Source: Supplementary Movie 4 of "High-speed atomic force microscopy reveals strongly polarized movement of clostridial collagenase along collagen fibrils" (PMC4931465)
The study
The authors use high-speed atomic force microscopy to film purified bacterial collagenase (ColG, from Clostridium histolyticum) on type I collagen from rat tail, assembled into thin, flat ribbons of fibrils on mica. No cells are present.

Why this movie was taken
It is the test of the enzyme's catalytic zinc. The buffer contains 1 mM o-phenanthroline, which sequesters that zinc; a companion movie shows ColG without it. Brightness reports surface height (Z-scale 5 nm), with no fluorescent label; ColG molecules appear as small particles. Both panels show the same 200 × 200 nm area (100 × 100 pixels): left, plain; right, with a white line marking collagen polarity (N and C ends), and open circles and lines marking positions and traces of individual ColG molecules from binding to dissociation. One frame per 0.3 s; the printed clock runs from 0.0 to 61.5 s. Scale bar 50 nm.

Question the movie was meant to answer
How do single ColG molecules behave on collagen fibrils when their catalytic zinc is sequestered, and does the collagen change?

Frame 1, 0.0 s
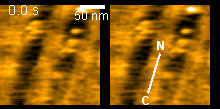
ColG is a multidomain zinc protease: known structures show a collagenase module carrying the catalytic zinc, linked to domains that include collagen-binding ones. Its substrate, type I collagen, is a triple helix about 300 nm long, wound so tightly that its peptide bonds are shielded. To digest it, ColG must grip the collagen, probably loosen the helix locally, and use a zinc-activated water to cut the chains again and again. Because the helices are aligned, each fibril has a direction, marked here from N to C end, along which an enzyme could move. For the mammalian collagenase MMP-1, cleavage itself is known to bias such motion. With o-phenanthroline taking the zinc, this experiment asks which steps survive without catalysis: binding, moving, releasing, or removing collagen.

At the start, the collagen forms a largely continuous sheet of fibrils running along the N–C axis, separated by lower, elongated grooves. These gaps already exist, so they serve as a baseline and cannot be read as digestion within this movie. A few compact, taller particles sit at the groove edges and near the top; they could be ColG or raised collagen, and none is circled yet. One frame cannot show whether any is moving.

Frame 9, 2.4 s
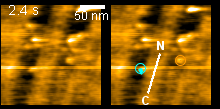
ColG still captures collagen with its catalytic zinc sequestered. One molecule lands in the left-hand groove by 0.3 s and is still there at 2.4 s, so it has been held for at least about 2 s. Its trace doubles back into a knot roughly 10 nm across, with no sustained run toward N or C. This looks like a tethered molecule jiggling or rebinding locally, although the scanning tip could add to the jitter. A second ColG is first marked at 2.4 s, beside the right-hand groove.

Binding probably relies on the collagen-binding domains and other contacts outside the active site. In related collagenases these domains need calcium, which o-phenanthroline binds only weakly.

The unmarked particles farther toward the N end shift and change height between frames, so at least some are probably mobile, but they could be ColG or loose collagen. The grooves fluctuate in depth without lasting widening, so no digestion is evident. The bright stripe crossing the first molecule is a scan disturbance.

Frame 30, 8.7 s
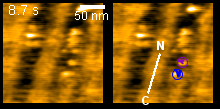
ColG is also letting go, so both binding and release survive without the catalytic zinc. The first molecule is last marked at 2.4 s and gone by 2.7 s, after about 2 s on collagen. The second is last marked at 3.9 s, after about 1.5 s. A third is marked at 4.2 s, in the very frame where the second vanishes and about 30 nm farther toward C, so it could be the same molecule hopping. A fourth, there by 6.6 s, lands within a few nanometres of where the second first bound. This edge of the right-hand groove may be a favoured site, probably because its helices are more exposed.

Once bound, both newcomers have knotted, back-and-forth traces, and by 8.7 s they have stayed at least 4.5 and 2.1 s. The third moves about 13 nm toward C by 6.0 s, swings back at 6.9 s and ends about 9 nm from its start; the fourth ends about 4 nm from its own. The surrounding collagen shifts much less than this, so the molecules themselves are swinging, without directed travel.

The groove looks deep where the second molecule left, but it does not stay deeper or widen, so I see no collagen loss.

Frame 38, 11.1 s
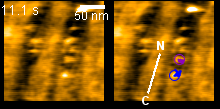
ColG is now holding on, with neither marked molecule released and no new one marked. The molecule nearer the C end has been bound for at least 6.9 s and its neighbour for at least 4.5 s, both longer than the first two stays. A lasting grip therefore does not need the catalytic zinc. The spread of stays probably reflects how many contacts each molecule makes, for instance one or two collagen-binding domains, although four molecules are too few to judge.

Both remain tethered rather than travelling: each trace folds back on itself within roughly 10 to 15 nm. Their spacing wavers between about 25 and 31 nm and reaches about 33 nm only at 11.1 s, too briefly to call directed movement. This fits local wobble or rebinding without cleavage to bias it, but cannot exclude slow drift along the fibril.

The groove floor around the neighbour nearer N is slightly deeper near 10 s and then becomes shallower again, so the collagen beneath these long-bound enzymes shows no lasting loss.

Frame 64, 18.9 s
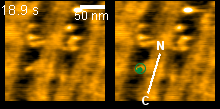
Both long-held ColG molecules now let go, showing that even a firm grip is reversible without the catalytic zinc. The one nearer the C end is last marked at 15.0 s and gone by 15.3 s, after at least 10.8 s. Its neighbour swings about 17 nm, mostly across the fibril axis, at 17.1 s and is gone by 17.4 s, after at least 10.5 s. That last swing could be contacts slipping before the final one opens. Departures about 2 s apart fit independent unbinding, although the tip could have helped: the neighbour is a thin smear at 16.2 s.

Their spacing had stretched to about 38 nm at 14.7 s and returned to about 28 nm by 15.0 s, so the earlier 33 nm was wobble, not travel.

At 15.6 s another ColG is marked in the left-hand groove, about 78 nm from the molecule just lost. It is probably a new arrival from solution and stays within roughly 10 nm of where it settles through 18.9 s.

The C-end molecule leaves level collagen behind. The dark patch at its neighbour's site probably re-exposes the existing groove, but whether it stays deeper needs later frames.

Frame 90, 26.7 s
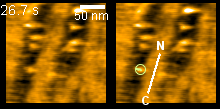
ColG keeps cycling on and off collagen without its catalytic zinc, now returning to a site it had used before. The left-groove molecule becomes restless before it goes: it swings about 17 nm, mostly across the axis, at 20.1 s and back by 20.4 s, then about 10 nm toward C at 21.0 s and back at 21.3 s, and is gone by 21.6 s. Weakening contacts or brief rebinding would move it this way. At 25.2 s a ColG is marked on the same spot for a single frame. By 25.8 s another, or the same one returning, is bound within about 4 nm of that spot, suggesting locally accessible collagen.

From 21.0 s, a ColG beside the right-hand groove roams more widely than earlier molecules. It crosses the fibril axis, moves back and forth, and by 24.0 s is about 11 nm from its starting point and 27 nm from its 22.8 s position; it is gone by 25.2 s. A loosely held molecule exchanging contacts would move this way, although the tip may push it.

The right groove remains low where the earlier neighbour left, but its outline and depth fluctuate, so collagen loss is not established.

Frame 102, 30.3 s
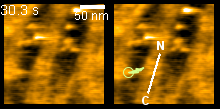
The left-groove ColG now loosens its hold without letting go, shifting between contacts rather than travelling along the collagen. From 26.7 to 28.8 s it stays within about 6 nm. By 29.1 s it is about 23 nm away, by 29.7 s nearly back, and at 30.3 s out again by about 25 nm, for a stay of at least 4.5 s. The motion is mostly across the fibril axis, and each shift of roughly 10 nm toward C is at least partly undone, so it gives no sign of directional bias. One collagen-binding domain could stay attached while the rest swings, or ColG could release briefly and rebind nearby; the tip may also push it, and its image is only a faint smear at 30.3 s.

Unmarked particles nearer N in this groove merge and separate between frames, again fitting mobile protein or loose collagen. The grooves do not widen steadily. One pit between tall particles in the right groove looks deepest at 29.7–30.3 s, but tip response beside tall objects could exaggerate it, so collagen loss is not established.

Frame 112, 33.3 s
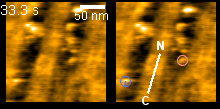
ColG keeps exchanging on the collagen without its catalytic zinc. The left-groove molecule regains its grip after the 30.3 s excursion: it swings back across the groove by 31.2 s and stays within roughly 5 nm until 32.4 s. It then shifts about 13 nm, partly across the axis and partly toward C, and is gone by 33.0 s, after at least 6.9 s. A single last step could be weakening contacts or a tip push, and does not make a directional run.

Two newly marked molecules now bind. One is marked in the left groove at 33.0 s, in the frame where the other is lost and roughly 40 nm away, so it could be a fresh arrival or a long rebinding hop. The other, at 33.3 s, sits in the right groove, about 20 nm from unmarked particles nearer N, so it may come from that cluster or from solution.

The right-groove floor looks deepest at 32.7 s and shallower at 33.3 s. Part of that change is the new ColG now sitting in the groove, so it says little about the collagen beneath.

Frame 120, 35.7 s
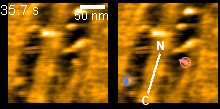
Both newly bound ColG molecules keep their grip without the catalytic zinc, having now been held for at least 2.4 s, and no further ColG is marked. Each explores a different short path. The left-groove molecule moves mainly along the fibril axis, but after starting a little toward N it slips back toward C at 34.8 s and returns, all within about 10 nm. The right-groove molecule sways mostly across the axis, over roughly 15 nm. Lack of net travel fits a tethered enzyme whose local contacts set which way it can swing. The tip may contribute: the left molecule is a broad streak at 34.8 s.

The unmarked particles are less firmly held. A tall one near N in the left groove shifts about 20–25 nm onto the neighbouring ridge by 35.7 s, while two in the right groove appear to join. They could be ColG or loose collagen.

The pocket beside the right-groove molecule is deep on its C side at 34.8 s, then on its N side at 35.7 s, so no lasting digestion is evident.

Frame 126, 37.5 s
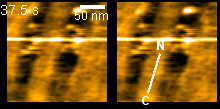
All three marked ColG molecules let go in this interval, so release without the catalytic zinc remains quick and frequent. The right-groove molecule shifts about 15 nm, mostly toward N, and is gone by 36.3 s, after at least 2.7 s; it may have joined the unmarked particles there rather than dissolved away. The left-groove molecule shifts about 13 nm toward N and is gone by 36.6 s, after at least 3.3 s, having ended about 25 nm nearer N than it began. Pre-release steps elsewhere point across the axis or toward C, so they look like slipping contacts, not polarised travel.

At 36.6 s a ColG is marked about 29 nm away, mainly across the axis: a new arrival or a rebinding hop, close to the left-groove spot used before. It slides sideways by 37.2 s and is gone by 37.5 s, a brief, probably weakly held visit.

An unmarked particle in the left groove appears to move roughly 35 nm toward C, though its identity is uncertain. The vacated right-groove pocket looks darker at 37.5 s, probably because it is uncovered. Farther toward C, the strip of collagen continuing this groove is now clearly lower than in the first 20 s, which could be loosened packing, lost collagen or tip wear.

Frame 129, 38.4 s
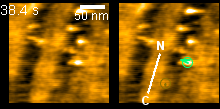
ColG refills vacated collagen within a fraction of a second, so binding remains quick without the catalytic zinc. Two newly marked molecules are present by 37.8 s and have stayed at least 0.6 s. One lands at the edge of the right-groove pocket, near where an earlier molecule let go; it could come from solution or from the unmarked particles nearer N. It swings about 15 nm across the fibril axis by 38.1 s and is nearly back by 38.4 s, with only about 6 nm of shift toward C. This fits a partly attached enzyme testing contacts. Its change from a faint streak to a tall, compact particle probably reflects firmer holding, or less smearing by the tip.

The other sits on the intact ridge nearer C and moves only a few nanometres, so ColG can also bind away from a groove.

The round pocket at 37.5 s is already shallower at 37.8 s. ColG has just arrived at its edge and may be filling or smearing across it, so the change does not show whether the collagen floor itself was altered.

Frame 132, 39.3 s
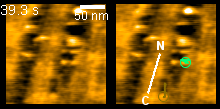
The two marked ColG molecules keep their hold without the catalytic zinc, but one grips locally while the other relocates. The ridge molecule jumps about 28 nm, mostly toward C, between 38.7 and 39.0 s, then stays within a few nanometres. A single unreversed step could be a slip or release and rebinding, helped perhaps by the tip, and does not amount to processive travel. A second molecule replacing it is also possible.

The groove-edge molecule stays within roughly 7 nm, so both stays now reach at least 1.5 s. It looks much lower after 38.4 s without leaving, so my earlier link between height and firmer holding was too strong; height probably varies with its posture or tip contact.

An unmarked particle nearer N leaves its place by 39.3 s, exposing a deep pit in the existing groove; it may have joined its neighbour. A shallow dip also marks the ridge molecule's old site. Both could be uncovered surface or tip response, so only persistence would suggest collagen loss.

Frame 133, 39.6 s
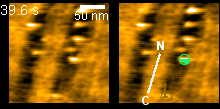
Both marked ColG molecules stay bound without the catalytic zinc, now for at least 1.8 s. Each shifts only about 6 nm, in different directions: the groove-edge molecule mostly toward N, the ridge molecule mostly across the axis. This again looks like tethered wobble, and the ridge molecule's earlier 28 nm jump toward C is not continued.

The groove-edge molecule turns tall and compact again. It may have changed posture or tip contact, but the low particle beside it is no longer separate, so the two proteins could also have joined.

Nearer N, an unmarked particle reappears at the side of the deep pit, about 28 nm from its neighbour, which is now more compact. This fits a particle separating from that neighbour, though a new arrival is possible. The pit is partly reoccupied, so its 39.3 s appearance is better explained by uncovered groove than by digestion. The dip at the ridge molecule's old site remains low, but it merges with the adjoining groove, and one more frame cannot establish collagen loss.

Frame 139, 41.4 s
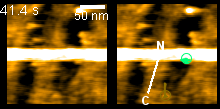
Both marked ColG molecules keep their grip without the catalytic zinc, with marked stays now of at least 3.6 s, and no release or new arrival is marked. The groove-edge molecule moves back and forth within about 10 nm, while the ridge molecule shifts only a few nanometres, still far from its site before the 28 nm jump. That jump therefore looks like a single relocation followed by stable tethering. At 41.4 s a scan disturbance hides the groove-edge molecule, so its presence there rests on the marker.

This molecule becomes low and broad at 39.9 s without an obvious partner splitting off, which favours a change of posture or tip contact over the protein joining I suggested.

Nearer N, the unmarked particle that had separated moves back beside its neighbour by 39.9 s; the pair then repeatedly merges and resolves, probably through weak contacts. Its departure uncovers the deep pit again, which is smaller by 41.1 s. The darker 41.4 s view is unreliable because of the disturbance, so collagen loss remains unproven.

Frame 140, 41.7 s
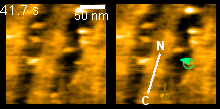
Both marked ColG molecules keep their grip without the catalytic zinc, for at least 3.9 s now. With the scan disturbance gone, the groove-edge molecule can be seen again as a low bump jutting into the groove. It has shifted about 11 nm, partly toward C and partly across the axis. That is a little beyond its recent path, but one step after a hidden frame is more likely swinging on a tether than travel. The ridge molecule barely moves, as expected if it has settled after its single jump.

Nearer N, the unmarked pair separates again, fitting weak contacts. A tall unmarked particle sits in the left groove and a smaller one in the right. Both lie within a few nanometres of particles seen there at 41.1 s, before the disturbance, so they have probably stayed put rather than arrived; the left one has become taller. They could be ColG or loose collagen.

The grooves are shallower than at 41.4 s, so that deepening was an imaging effect or reversible change, not lasting collagen loss.

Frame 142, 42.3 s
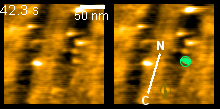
Both marked ColG molecules still grip collagen without the catalytic zinc, now for at least 4.5 s, but the ridge molecule proves less settled than I suggested. Between 42.0 and 42.3 s it steps about 12 nm back toward N, undoing roughly 40% of its earlier 28 nm jump toward C. Because the jump is partly reversed, it looks like slipping or rebinding between nearby contacts rather than directed travel, although the tip could have moved it. The groove-edge molecule also drifts back by about 7 nm, as expected for swinging on a tether.

Unmarked particles in the right groove exchange places more freely: the smallest appears to cross to its neighbours by 42.0 s, and one of the taller pair shifts about 25 nm across the axis between 41.7 and 42.3 s. Their close spacing leaves these identities uncertain.

The pocket beside the groove-edge molecule becomes smaller, while the left groove darkens nearer C, so these two changes fit fluctuation. The lowered strip farther toward C along the right groove persists, so collagen change there stays open.

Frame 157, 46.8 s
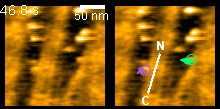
Without its catalytic zinc, ColG explores collagen reversibly before letting go. The ridge molecule steps back another 17 nm or so toward N by 42.9 s, returning to within about 8 nm of its starting site. It is last marked there at 43.8 s and gone by 44.1 s, after at least 6 s. Its earlier jump toward C was therefore a round trip, not the lasting relocation I first suggested; slipping contacts or rebinding fit, although the tip may have helped.

The groove-edge ColG remains bound, now for at least 9 s. It works back and forth, ending about 13 nm away, diagonally toward N and the neighbouring ridge, too small a shift to show directed travel.

Another ColG is marked at 44.1 s in the left groove, within about 4 nm of the spot held near 21 s and again around 26 s. It later swings about 12 nm, mainly across the axis. A tall unmarked particle disappeared from that groove before 43.2 s, so this may not be a fresh arrival.

The right-groove pit is deep at 46.2 s and still as large at 46.8 s, larger than in the first seconds. Displaced particles may have uncovered it, but it no longer argues against collagen loss.

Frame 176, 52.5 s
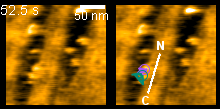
Two ColG molecules now occupy neighbouring collagen contacts without the catalytic zinc. The earlier left-groove molecule has held for at least 8.4 s and ends within about 5 nm of where it was at 46.8 s. Another is marked beside it at 50.1 s, about 14 nm nearer C. Its trace loops some 20 nm into the groove and about 13 nm toward C, then returns, as expected for swinging or rebinding rather than directed travel. A small unmarked particle lay nearby at 49.8 s, so it may not be a fresh arrival.

On the ridge nearer C, a tall ColG is marked from 48.0 to 49.5 s and gone by 49.8 s. It moves only about 4 nm, a brief but steady visit that leaves no lasting dent. The groove-edge molecule is last marked at 50.7 s, after at least 12.9 s, the longest stay so far. A bump within about 10 nm at 52.5 s means either it has not really left or another protein has replaced it.

The pocket beside it stays deep through about 51 s and is smaller at 52.5 s, while the strip farther toward C remains low. Fluctuation explains the pocket; it explains the lasting strip less well.

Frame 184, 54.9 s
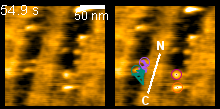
Without its catalytic zinc, ColG is still binding, swinging and sharing neighbouring sites. Two newly marked molecules are present at 54.9 s, about 26 nm apart, one at the C-side tip of the right groove and the other on the collagen beyond it. Both probably come from solution, as the unmarked right-groove particles largely remain.

The left-groove pair stays bound, now for at least 10.8 and 4.8 s. Their markers nearly coincide at 52.8–53.1 s, so identities could have swapped, then separate to about 22 nm. One ends roughly 14 nm toward N, while the other swings a similar distance, mostly across the axis. Neighbours moving differently fits individual tethering better than a shared directional push.

An unmarked particle nearer N leaves this groove by 54.0 s, uncovering its floor. The bump at the groove-edge molecule's old site lingers, so that departure remains uncertain. The nearby pit stays deep from 53.7 to 54.9 s with only small changes in size, so nothing here separates uncovered groove from collagen loss.

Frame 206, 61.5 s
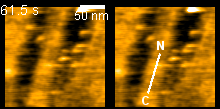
All four marked ColG molecules let go by the end, confirming that release does not need the catalytic zinc. The molecule on the collagen beyond the right groove is marked only at 54.9 s, a very brief visit. Its neighbour turns low and is gone by 57.6 s, after at least 2.4 s.

In the left groove, the longer-held molecule is last marked at 55.2 s, after at least 11.1 s, but may only have hopped: a tall unmarked particle sits about 35 nm toward N at 56.1 s, then by 58.2 s lies within about 5 nm of its old place. Its partner is marked until 61.2 s, also at least 11.1 s, still shifting within about 10 nm; its bump is gone at 61.5 s, uncovering groove.

Over the movie, binding, local exploration and release persist without sustained travel. The right-groove pit shrinks after about 55 s and is partly filled at 61.5 s as unmarked particles rearrange. The strip continuing this groove toward C stays lower than in the first 20 s, while the neighbouring ridge and left groove do not change. One strip cannot say whether collagen was lost or merely loosened, or whether residual catalysis or the tip did it, so complete block of catalysis is not shown here.

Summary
ColG is a multidomain protease that must grip triple-helical collagen before its catalytic zinc can help cut it. With o-phenanthroline sequestering the zinc, ColG still binds, explores locally and releases. Eighteen stays are marked. The first molecule lands by 0.3 s and is gone by 2.7 s. Others range from a single frame (25.2 and 54.9 s) to at least 12.9 s, for a groove-edge molecule marked from 37.8 to 50.7 s. Bound molecules mostly work back and forth within 10–25 nm, probably tethered by collagen-binding domains while other contacts open and re-form. The largest single steps are about 28 nm; one, toward C at 39.0 s, is reversed in steps by 42.9 s. Vacated places are often refilled, sometimes within a second, and several departures may have been hops. By 61.5 s no molecule is marked. Unmarked particles, either ColG or loose collagen, rearrange throughout. The grooves keep their arrangement, but the C-ward continuation of the right groove becomes lower from about 25 s and stays so after 36 s.

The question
The movie answers the first half well. ColG binding, local movement and release do not require available catalytic zinc (26.7, 38.4 and 41.7 s; all unmarked at 61.5 s). No marked molecule makes a sustained directional run: the largest net shifts along the fibril are about 21–25 nm. In the companion movie without o-phenanthroline, at least three marked molecules cover about 43–54 nm along the fibril in 7–9 s. Slow or weakly biased motion here cannot be excluded from so few traces.

The second half stays open. Most collagen keeps its height, and pits change as particles cover and uncover them. One strip along the right groove is lastingly lower, while the neighbouring ridge and left groove are steady. Loosened packing, tip wear or some residual cutting could each explain it. In the related collagenase ColT, phenanthroline pretreatment reduced activity but did not abolish it (PMC3711286).

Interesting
First, ColG returns to a few spots. Seven of the 18 stays begin within about 13 nm of one left-groove point (0.3, 15.6, 25.2, 25.8, 36.6, 44.1 and 50.1 s), and seven more begin in the right-groove pocket or at its C-side tip. Exposed or loosened helices may offer preferred contacts. Confidence is moderate, since one molecule may return or hop and some sites away from the grooves also bind. Mapping many landings against the collagen repeat, with shuffled positions as a control, would test this.

Second, stays vary more than tenfold, suggesting that molecules differ in how many contacts they make. Confidence is low to moderate, because traces are few and rebinding could extend stays. Comparing dwell times for ColG lacking collagen-binding domains, at several calcium levels, would test this.

Third, the ridge molecule's trip toward C and back (38.7–42.9 s) proceeds in steps of about 28, 12 and 17 nm. ColG may hop between discrete contacts without cleavage. Confidence is low: this is one trace, and tip pushing or molecular replacement is possible. Varying tip force and scan direction, and tracking tagged ColG by single-molecule fluorescence, would help.

